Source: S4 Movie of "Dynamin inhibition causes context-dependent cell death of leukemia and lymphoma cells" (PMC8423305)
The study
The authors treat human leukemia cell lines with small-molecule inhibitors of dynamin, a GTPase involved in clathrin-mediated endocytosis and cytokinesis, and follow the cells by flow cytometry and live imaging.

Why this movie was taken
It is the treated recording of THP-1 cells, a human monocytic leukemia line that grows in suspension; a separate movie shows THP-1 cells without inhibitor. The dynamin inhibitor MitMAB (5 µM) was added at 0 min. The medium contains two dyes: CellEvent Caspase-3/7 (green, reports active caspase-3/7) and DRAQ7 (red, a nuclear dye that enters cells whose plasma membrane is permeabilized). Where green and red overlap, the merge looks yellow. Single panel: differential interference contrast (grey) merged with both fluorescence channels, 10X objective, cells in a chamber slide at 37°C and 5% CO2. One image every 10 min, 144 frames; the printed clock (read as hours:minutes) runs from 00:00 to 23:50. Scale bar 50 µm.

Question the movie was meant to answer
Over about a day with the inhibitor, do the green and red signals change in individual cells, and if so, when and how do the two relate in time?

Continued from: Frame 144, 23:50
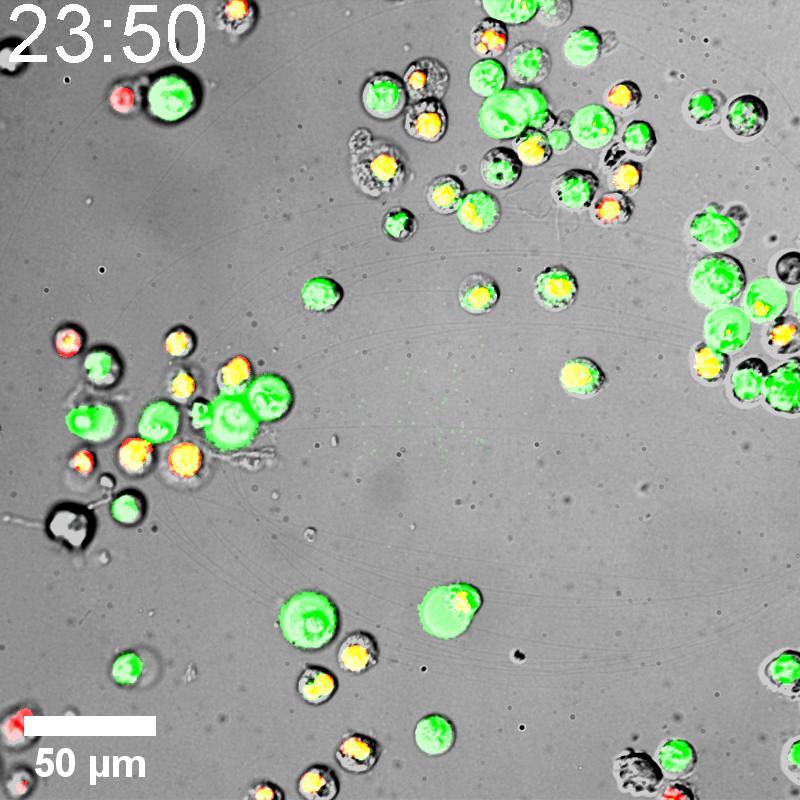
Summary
Nearly all THP-1 cells in view activate caspase-3/7 during a day in MitMAB, and many then lose their membrane barrier. At 00:00 most are sealed and CellEvent-negative; they round up early compared with untreated cells, but for about five hours death stays scattered, so the drug does not cause rapid mass lysis. From about 05:10 cells activate one by one, many after their cortex blebs or puckers, consistent with actomyosin contraction during apoptosis. The first complete sequence in view runs from CellEvent at 05:40 to DRAQ7 at 08:00 to 08:10 and a pale ghost by 08:50. Many later cells swell as CellEvent spreads through them, gain a DRAQ7-positive core, then lose diffuse CellEvent, probably as soluble contents leak out. About half the cells are labelled by 15:00, and by 23:50 only about four of some seventy remain unlabelled. Some CellEvent-positive cells still exclude DRAQ7. The pattern fits asynchronous apoptosis ending in secondary necrosis. In the untreated recording only about six cells are labelled at the end, so the mass death accompanies MitMAB. Whether dynamin inhibition or the amphiphile's direct action on membranes triggers it is not shown.

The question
Yes: both signals rise in individual cells, and wherever both transitions could be followed, CellEvent came first. Apart from an isolated weak case at 04:00, activation runs from about 05:10 to the end, with DRAQ7 entry from about 08:00. The delay varies from about 20 minutes (unlabelled at 14:20, CellEvent at 14:30, DRAQ7 at 14:50) to more than nine hours: the first cell of the main wave, positive at 05:10, shows a DRAQ7 trace only at 14:30. The frames at 07:10, 10:40, 15:00 and 23:50 show the population shift. The movie answers order and timing clearly for tracked cells but only partly for all: cells drift, ten-minute sampling may miss brief phases, and a few DRAQ7-only or DRAQ7-dominant cells, one of which gained CellEvent afterwards (01:20 to 01:50), have unseen onsets.

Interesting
1. Swelling usually precedes permeabilization, and DRAQ7 often enters well before diffuse CellEvent is lost, by up to several hours. One cell reverses this, paling at 18:50 before DRAQ7 appears at 19:00. A small lesion followed by a larger rupture is one explanation, and NINJ1 is a candidate for the rupture. Gasdermin E is less likely to be required, because its loss did not reduce secondary necrosis in THP-1 cells [PMC6288192]. I am fairly sure of the usual sequence, but the mechanism is a guess. NINJ1 knockout, osmotic protectants such as PEGs, and LDH release could test it.

2. Blebbing often precedes detectable CellEvent, and re-rounding is not necessarily recovery: several cells that blebbed and became round again while unlabelled turned positive 10 to 30 minutes later. Contraction may reflect sub-threshold caspase activity or a direct effect of MitMAB on the cortex. One waisted cell that rounded up and then died may have failed division, the route by which MitMAB kills HeLa cells [PMC3142233]. I am confident of the order in several cells, not the cause. Faster imaging with a FRET caspase sensor and a nuclear marker, plus ROCK or pan-caspase inhibitors, could separate these.

3. Some cells extend branching or beaded processes, before or after CellEvent becomes visible, and one sheds a small DRAQ7-negative body. These resemble the apoptopodia and apoptotic bodies of dying THP-1 cells [PMC4490561]; I am moderately sure. Annexin V imaging and pannexin-1 inhibition, which increases apoptotic body formation in monocytes, could test this.

